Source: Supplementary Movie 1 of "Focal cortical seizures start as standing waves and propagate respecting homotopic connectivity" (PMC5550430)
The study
The authors put a pipette containing picrotoxin, a GABA-A receptor blocker, into medial primary visual cortex (V1) of awake, head-fixed mice. They record the local field potential and image calcium across the cortex, comparing epileptiform activity with the map of visual space (retinotopy).

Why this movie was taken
It shows example interictal events, the short discharges that occur between seizures. Excitatory cortical neurons express a calcium sensor (GCaMP3 or GCaMP6f; which animal has which is not stated). Each row is one mouse. The leftmost panel is a still retinotopic map, its colours giving preferred horizontal position, with V1 and LM (latero-medial visual area) labelled. The four panels to its right are separate events in that mouse, viewed through a cranial window over the left hemisphere. Dashed white lines outline visual areas. Dark to bright red shows increasing fluorescence change, each event normalised to its own maximum. Playback is 35 frames/s, half real speed (imaging at 70 Hz, so about 14 ms per frame). No clock or scale bar.

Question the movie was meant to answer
Where in the imaged cortex does calcium change during an interictal event, how does this develop over time, and how does it relate to the retinotopic map?

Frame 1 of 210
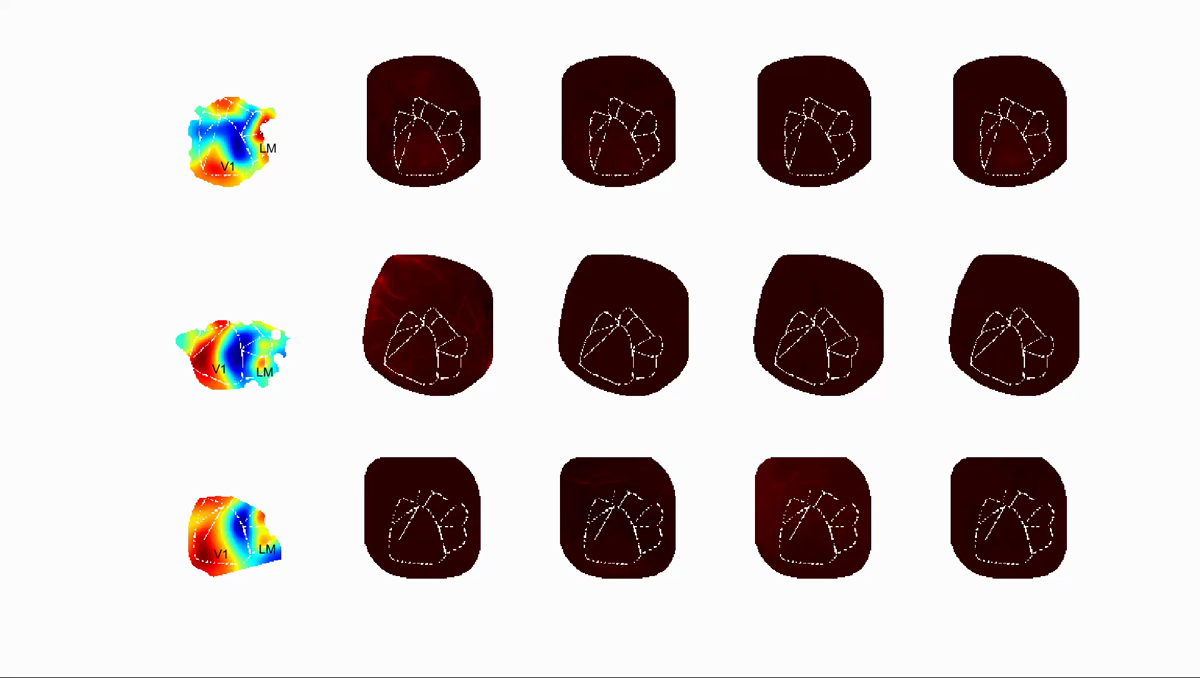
The system is the visual cortex of an awake mouse, where excitatory neurons in V1 and the surrounding higher visual areas report their population spiking and depolarisation through GCaMP, with a lag set by calcium and sensor kinetics. In V1, preferred horizontal position shifts smoothly from medial to lateral, then reverses at the LM border, which in mice represents the vertical meridian. V1 and LM therefore each hold a map of the same space, and V1 axons are known to link matching positions. Local recurrent excitation is normally held in check by interneurons releasing GABA onto GABA-A receptors. Picrotoxin in medial V1 blocks those receptors, so a small group of neurons can recruit one another into a synchronous discharge. The test is whether that discharge stays at the focus, spreads to neighbouring cortex, or also reaches retinotopically matched sites in other areas.

For now the cortex is between discharges: V1 and LM are near baseline in all twelve events, with no focus at the drug site. The second mouse's first event has a weak, widespread signal with vessel-like streaks, and the third mouse's third event is faintly raised. These probably reflect ongoing activity, blood flow or movement, and normalisation prevents comparing amplitudes between events.

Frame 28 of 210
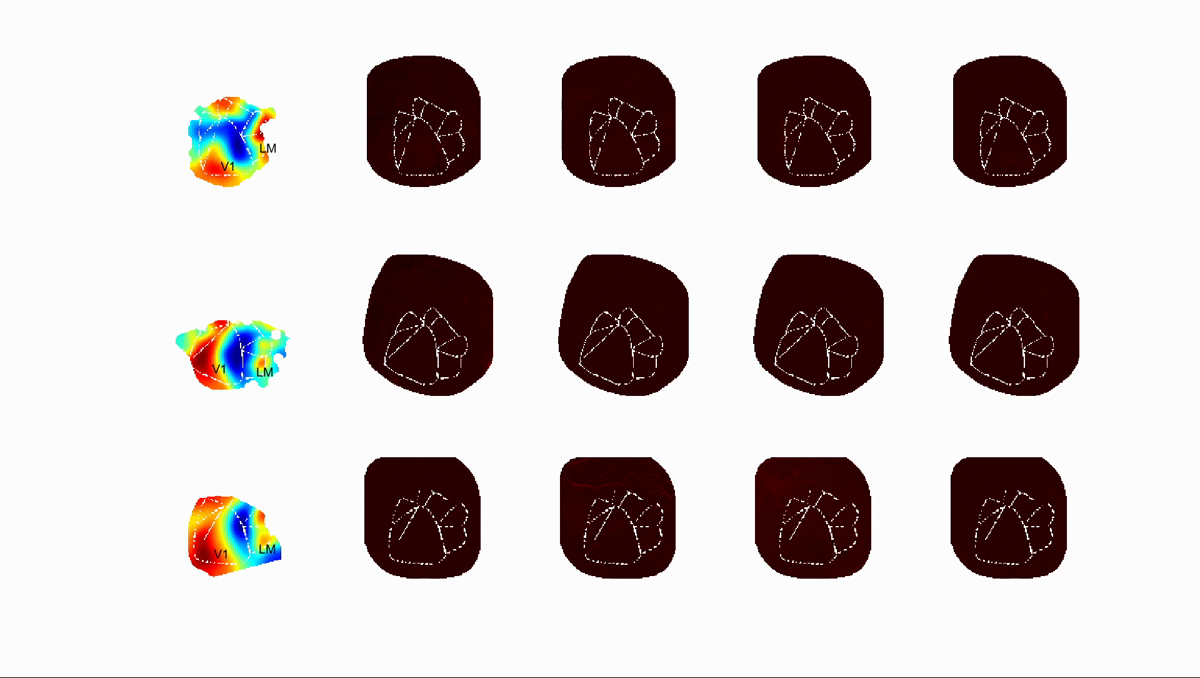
The cortex stays between discharges for these roughly 0.4 s: no focus appears in medial V1, and LM shows no matching response in any of the twelve events. With picrotoxin already in place, this suggests that losing GABA-A inhibition makes the local network able to discharge without making it fire continuously. Probably the neurons must recover from an earlier discharge, or wait for enough chance spiking, before recurrent excitation can run away; potassium currents and GABA-B receptors, which picrotoxin spares, could help hold them quiet.

The diffuse signal in the second mouse's first event flares briefly, then fades to near baseline. It is strongest along vessel-like streaks outside the visual areas, which fits blood flow or movement better than a discharge spreading from V1. A faint haze over V1 in the first mouse's first event also fades, perhaps residual calcium from earlier activity, though it is too weak to be sure.

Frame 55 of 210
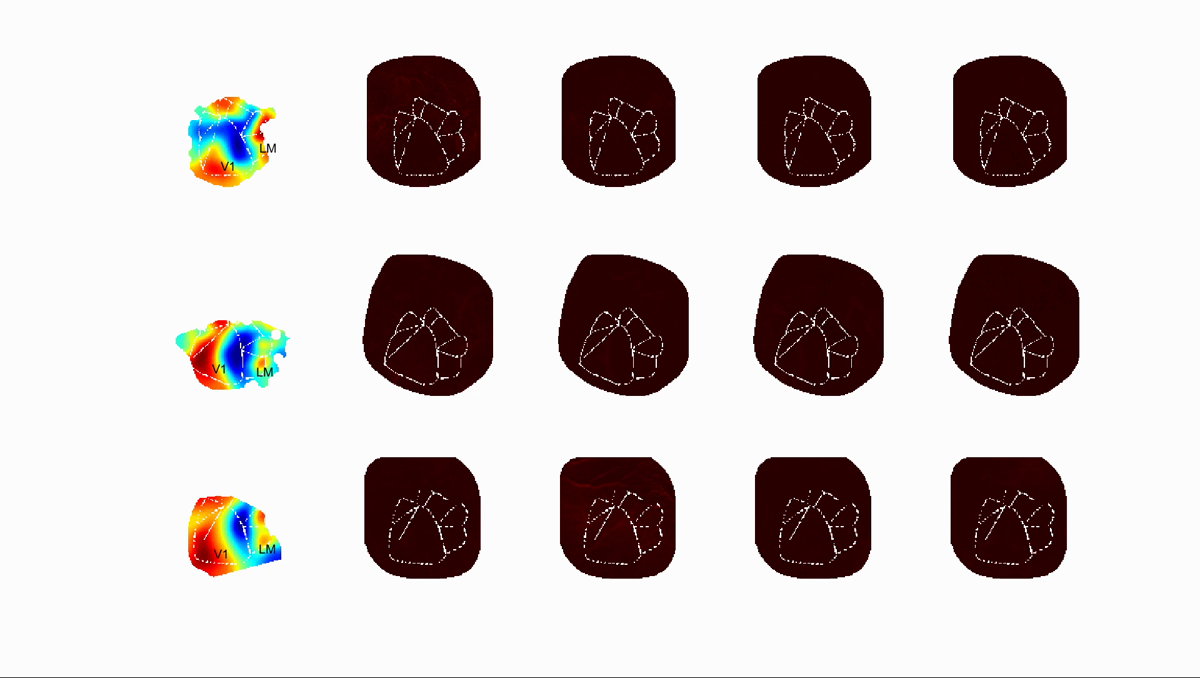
The cortex is still between discharges after another 0.4 s or so: none of the twelve events shows a focus in medial V1 or a matching site in LM. There is also no gradual calcium build-up at the drug site. If a discharge follows, its recruitment should therefore look abrupt at this scale, as expected when recurrent excitation must pass a threshold before it runs away. Sparse spiking by a few disinhibited neurons could still be happening below what wide-field GCaMP can resolve.

The small changes are broad and differ between events. A faint signal rises across much of the window in the first mouse's first event and the third mouse's second event, while the haze in the third mouse's third event fades. These changes ignore the V1 and LM borders and are partly streaked like vessels, so they are probably ordinary cortical fluctuations, blood flow or movement, rather than spread from the picrotoxin focus.

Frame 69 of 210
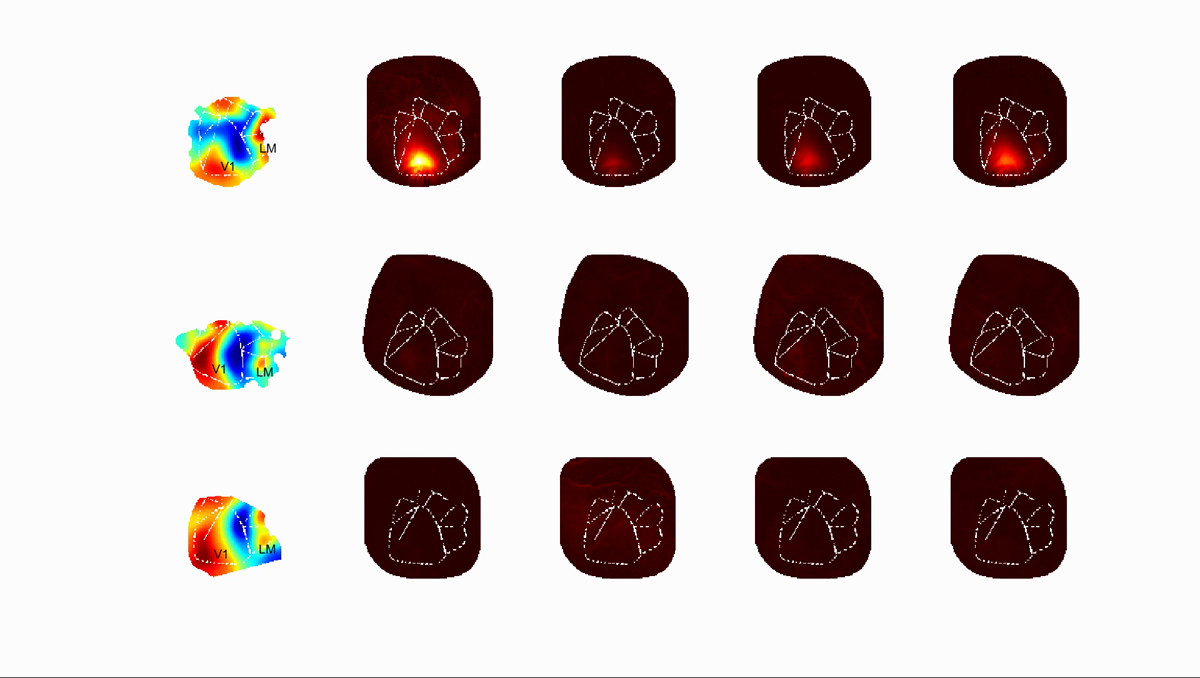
The first mouse's V1 has now begun an interictal discharge. Within about 30 ms, GCaMP fluorescence goes from no visible focus to a focal rise in posterior-medial V1, at nearly the same site in all four events. This recurring site fits a fixed patch of disinhibited cortex, presumably around the pipette. The abrupt onset fits recurrent excitation running away past a threshold, with many excitatory neurons firing almost together and calcium entering through voltage-gated channels and NMDA receptors.

The signal is strongest at the focus and grades off into surrounding V1, probably from local axons and neuropil as well as scattered light. The first event is nearest its own maximum and the second is just starting, so the events are at different phases of their rise; their shared timing probably reflects alignment by the authors. No distinct second focus stands out in LM; the first event's faint lateral glow is too diffuse to call.

The second mouse shows at most a trace in medial V1, and the third has no focus yet.

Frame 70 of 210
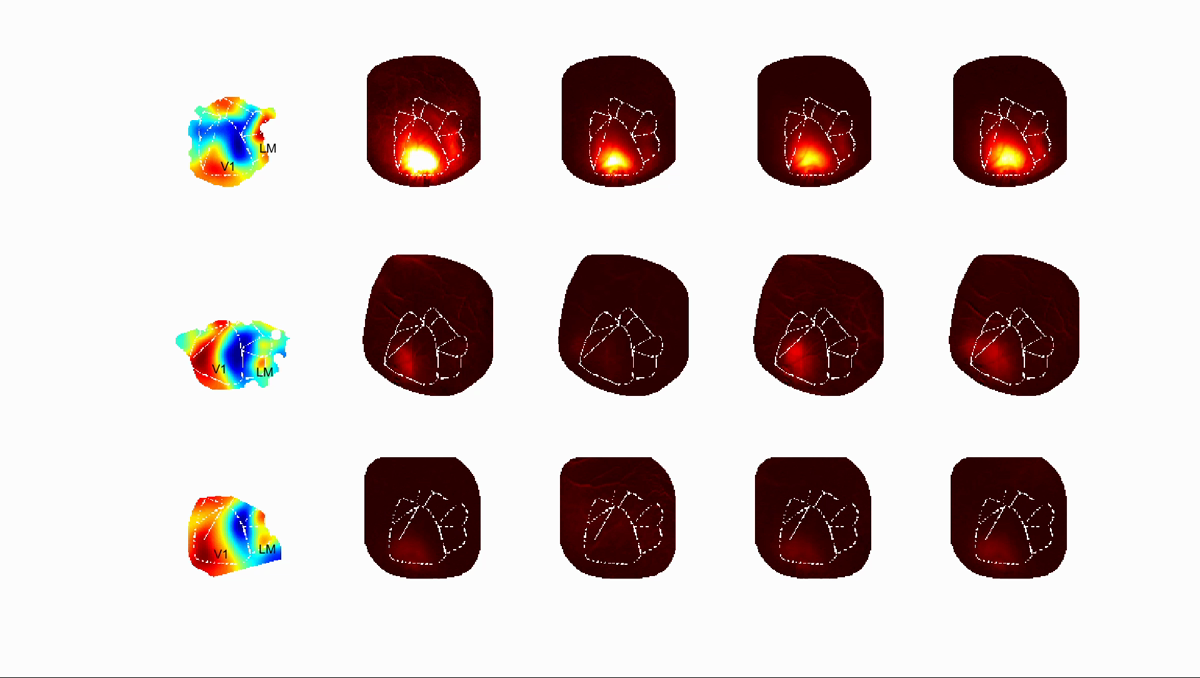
The first mouse's discharge is now recruiting strongly, while discharges begin at V1 foci in the other two mice. Within one 14 ms frame, the first mouse's second event goes from a trace to an intense focus, at the same posterior-medial V1 site as its other events. Such a steep rise fits nearly synchronous firing among disinhibited excitatory neurons; because GCaMP lags spiking, the spikes probably came slightly earlier.

The signal also extends further across V1, with its peak still at the focus. Axonal recruitment probably contributes, but scattered light and growing amplitude would also widen it. In the first mouse, a weak glow in LM already rises above the cortex between it and the V1 focus in all four events. It is strongest in events one and four, hinting at a projected response.

In the second mouse, events one, three and four light medial V1, in the map region matching its medial extreme; event two lags. The third mouse shows only a faint posterior-medial rise, clearest in events one, three and four. Neither mouse shows a clear LM response yet.

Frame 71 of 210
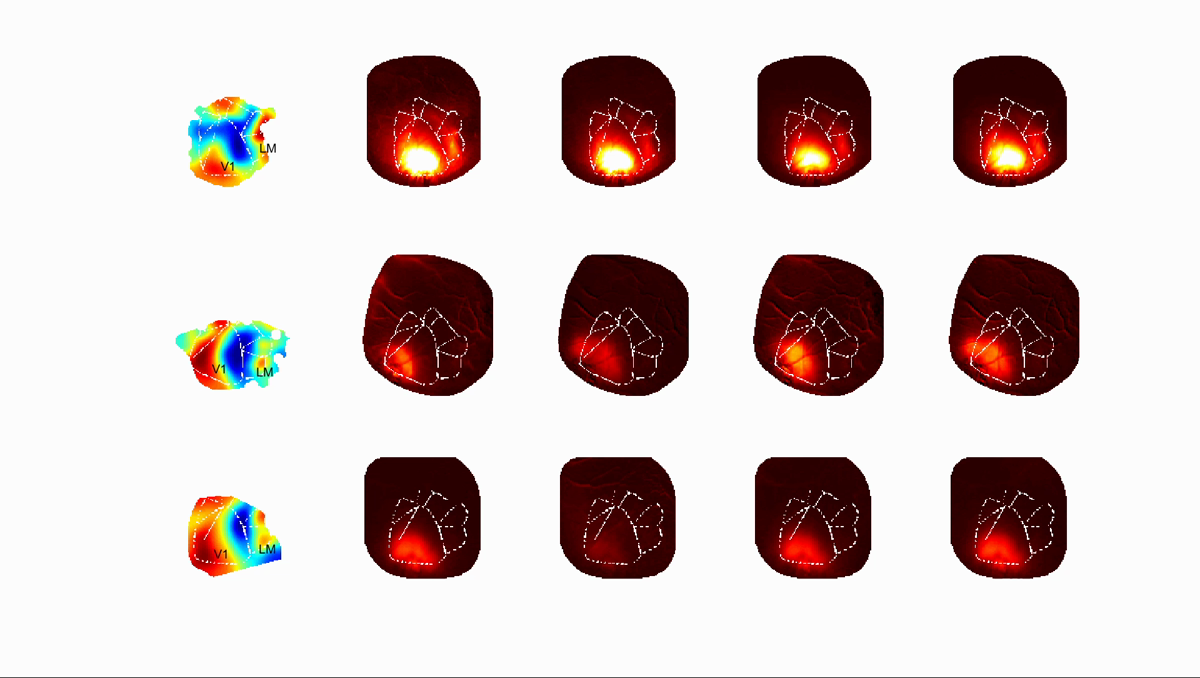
The discharge is now established at the V1 focus in all three mice, and in the first mouse the lateral response has become clearer. There, the posterior-medial V1 focus intensifies at a fixed site in all four events, while a weaker patch in LM stands apart from it, separated by dimmer cortex near the V1-LM border. Scattered light or purely contiguous spread should simply fade with distance, so this gap favours V1 axons exciting LM directly. The patch lies where LM's map comes back to nearly the same preferred position as the V1 focus, which suggests retinotopic matching.

In the second mouse, medial V1 brightens steeply within 14 ms and event two now joins; the signal crosses V1's medial border, most clearly in event four. The paired light-dark vessel edges there probably reflect slight brain movement. A very faint rise, about 5% of the display range, appears in this mouse's LM in events one, three and four; it could be the same kind of projected response, but vessel edges nearby make it uncertain. The third mouse's posterior-medial V1 ignites in events one, three and four, while event two shows only a trace, and its LM does not yet stand out.

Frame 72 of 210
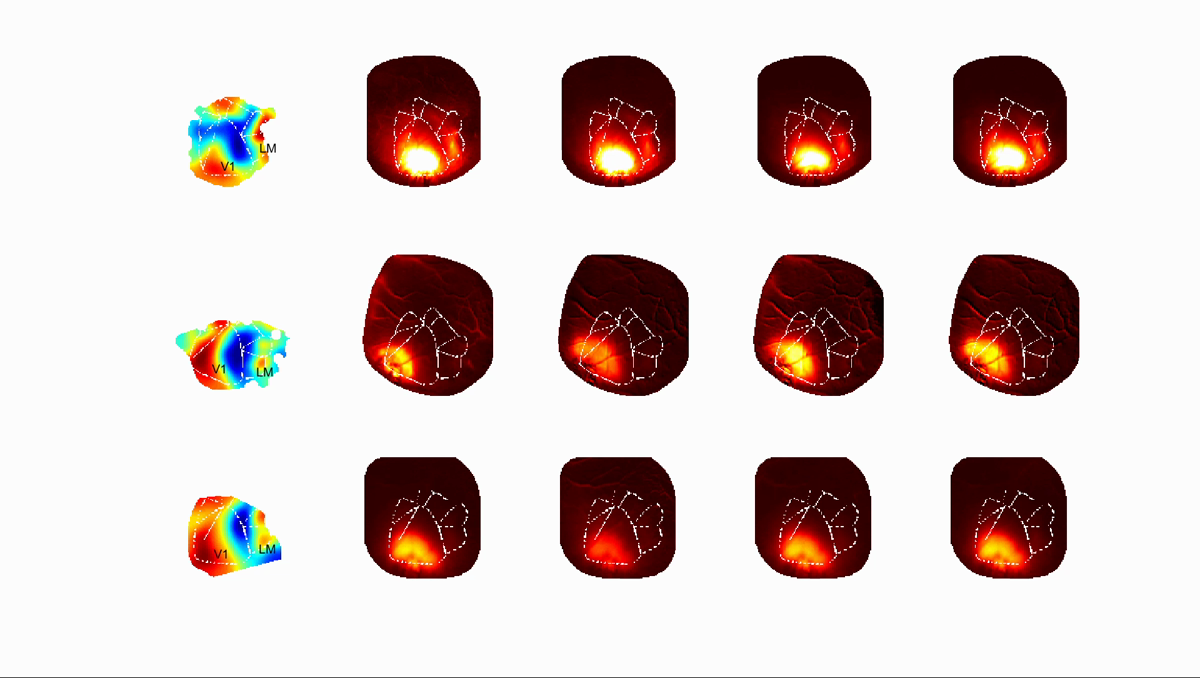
The discharge is still building in place in the second and third mice. Medial V1 in the second mouse and posterior-medial V1 in the third brighten sharply in all four events within 14 ms. The foci barely move, except in the second mouse's event one, where the active patch widens towards and across V1's medial border. The third mouse's event two, a trace one frame ago, now has a clear focus at the same site as the others, only later. Overall this looks more like a fixed patch of disinhibited neurons amplifying its own firing than a wave travelling across V1, though GCaMP's slow rise could be integrating spikes that have already occurred.

In the first mouse, the LM patch strengthens, especially in events two to four, and dimmer cortex still separates it from V1. That persistence supports a projected response. The V1 core is near the top of the display scale, so its further growth is hard to judge.

LM is now joining weakly in the other two mice. In the second, a small patch at about 5-7% of the display range sits lateral to dimmer cortex at the V1-LM border. In the third, a low lobe starts to extend into LM, though it is partly merged with the glow from V1.

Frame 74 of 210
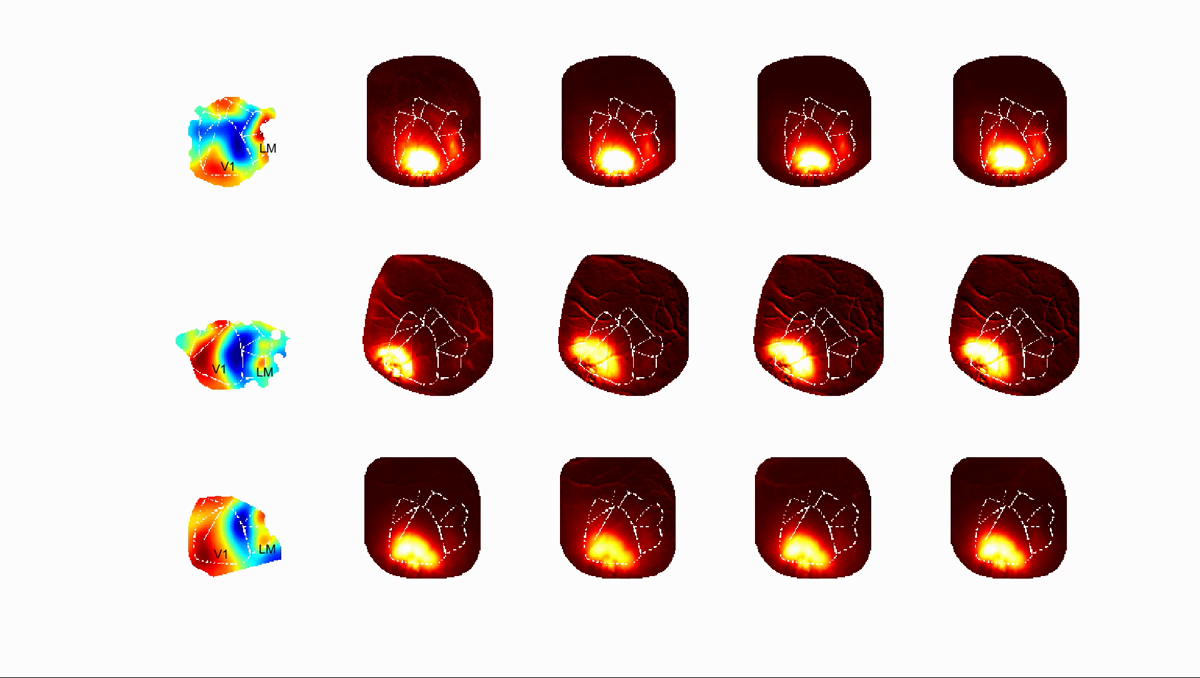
The V1 discharge is nearing its peak in the second and third mice, while recruitment has stopped growing in the first. Over about 28 ms, the late-starting second event in both later mice catches up with its neighbours at much the same site. Onset timing therefore varies, but the rise is stereotyped, as expected once recurrent excitation passes threshold in a fixed disinhibited patch.

In the second mouse, the strongest calcium signal now straddles V1's medial border, so neurons beyond V1 may be joining through local axons; picrotoxin diffusion or scattered light could also explain it. The third mouse's focus stays in posterior-medial V1.

The first mouse's V1 surround has dimmed slightly and its LM patch has just passed its peak, at roughly 40-55% of the display range. LM rose less than one frame behind the V1 cortex around the focus, which fits fast synaptic drive but is too short for this imaging to resolve. LM also responds weakly in the other two mice: a patch at about 8-9% of the range in the second, clearest in events two to four, and a lobe at about 12-13% in the third, brighter than the border cortex anterior to the focus. The LM response thus seems shared by all three mice and differs mainly in strength.

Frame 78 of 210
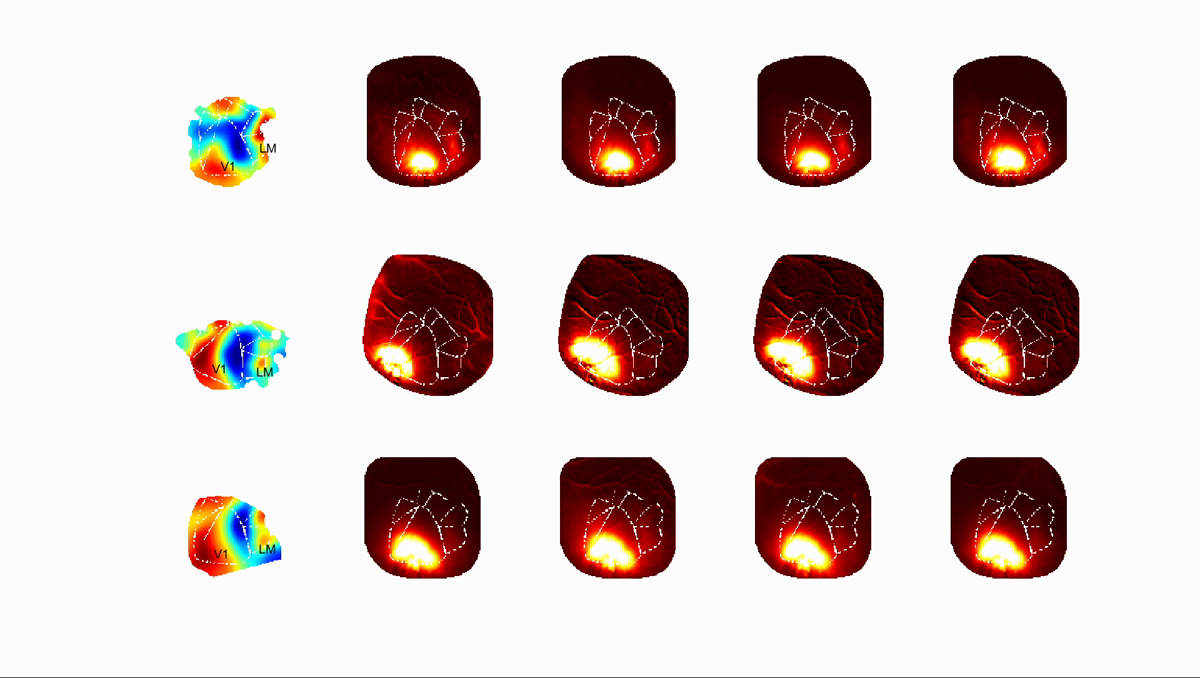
The discharge has reached its plateau in the second and third mice, while the first mouse is already recovering. Over about 57 ms, V1 calcium in the later two mice rises to the top of the display scale within roughly the first 30 ms. It then holds in place, without a front sweeping across the rest of V1. Neurons beyond the picrotoxin patch probably still have working GABA-A inhibition; in other focal epilepsy models, fast interneuron recruitment restrains lateral spread [PMC6462485].

In the first mouse, the intense V1 core contracts, and both its surround and the LM patch dim while staying where they were. This fits spiking that has slowed or stopped, probably through potassium currents, GABA-B receptors and synaptic depression, with calcium clearance and GCaMP unbinding setting the slower fade. LM need not recover sooner than V1, because display saturation hides early decline in the core.

The other two mice hold a weak LM response through the plateau. The third mouse's lobe reaches about 13-17% of the display range in all four events, still above the border cortex anterior to the focus. The second mouse's patch stays near 6-10%, but V1's widening glow now nearly fills the gap beside it. The second mouse's first event also brightens along the window's medial edge, away from V1, more like movement or blood flow than spread.

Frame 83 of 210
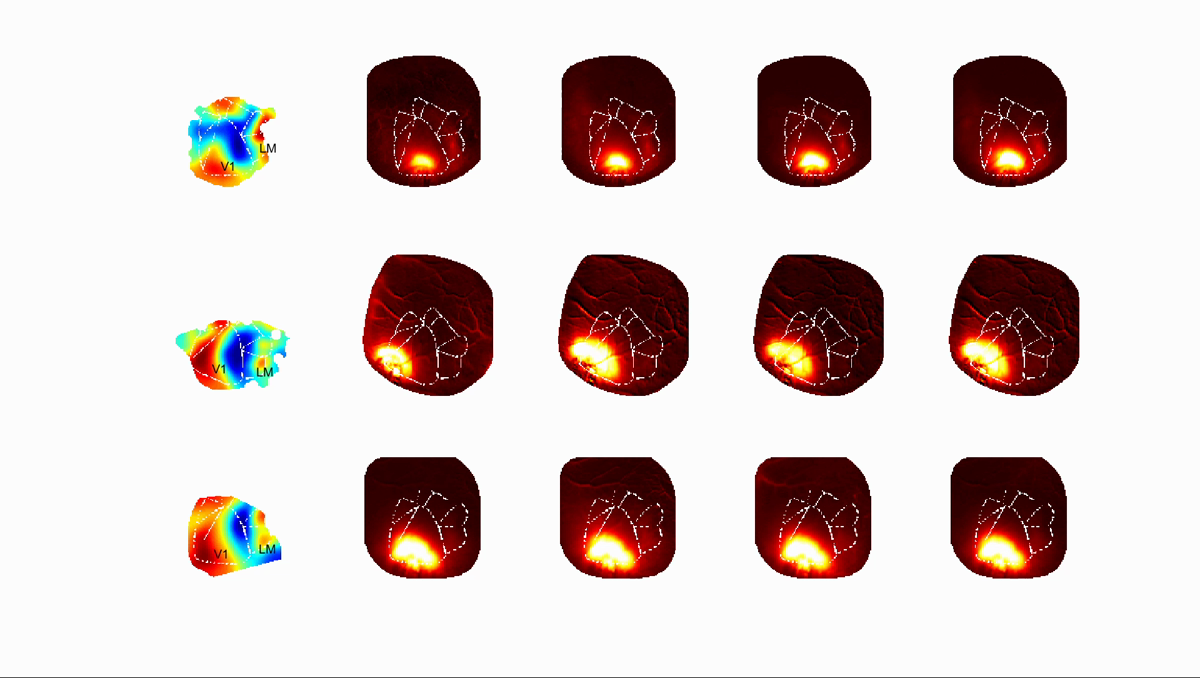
Recovery now dominates in the first mouse and is starting in the second, while the third stays close to plateau. Over about 71 ms, the first mouse's V1 core shrinks towards its original focus and drops off the display ceiling, most clearly in events one and two, so its decline is now directly visible. The LM patch loses about a third of its signal over the same period, to roughly 20% of the display range, without moving. This parallel fade in place suggests that LM's response does not outlast the V1 drive as a self-sustaining discharge, though sensor decay would blur differences in when spiking ended.

In the second mouse, the active patch straddling V1's medial border contracts slightly, most clearly in events one and three; the third mouse's posterior-medial V1 barely changes. Their slower recovery could reflect longer firing, a larger calcium load or a different GCaMP variant. Their weak LM signals follow V1: the second mouse's declines, fastest in event three, while the third mouse's lobe only begins to fall. The medial-edge glow in the second mouse's first event also fades.

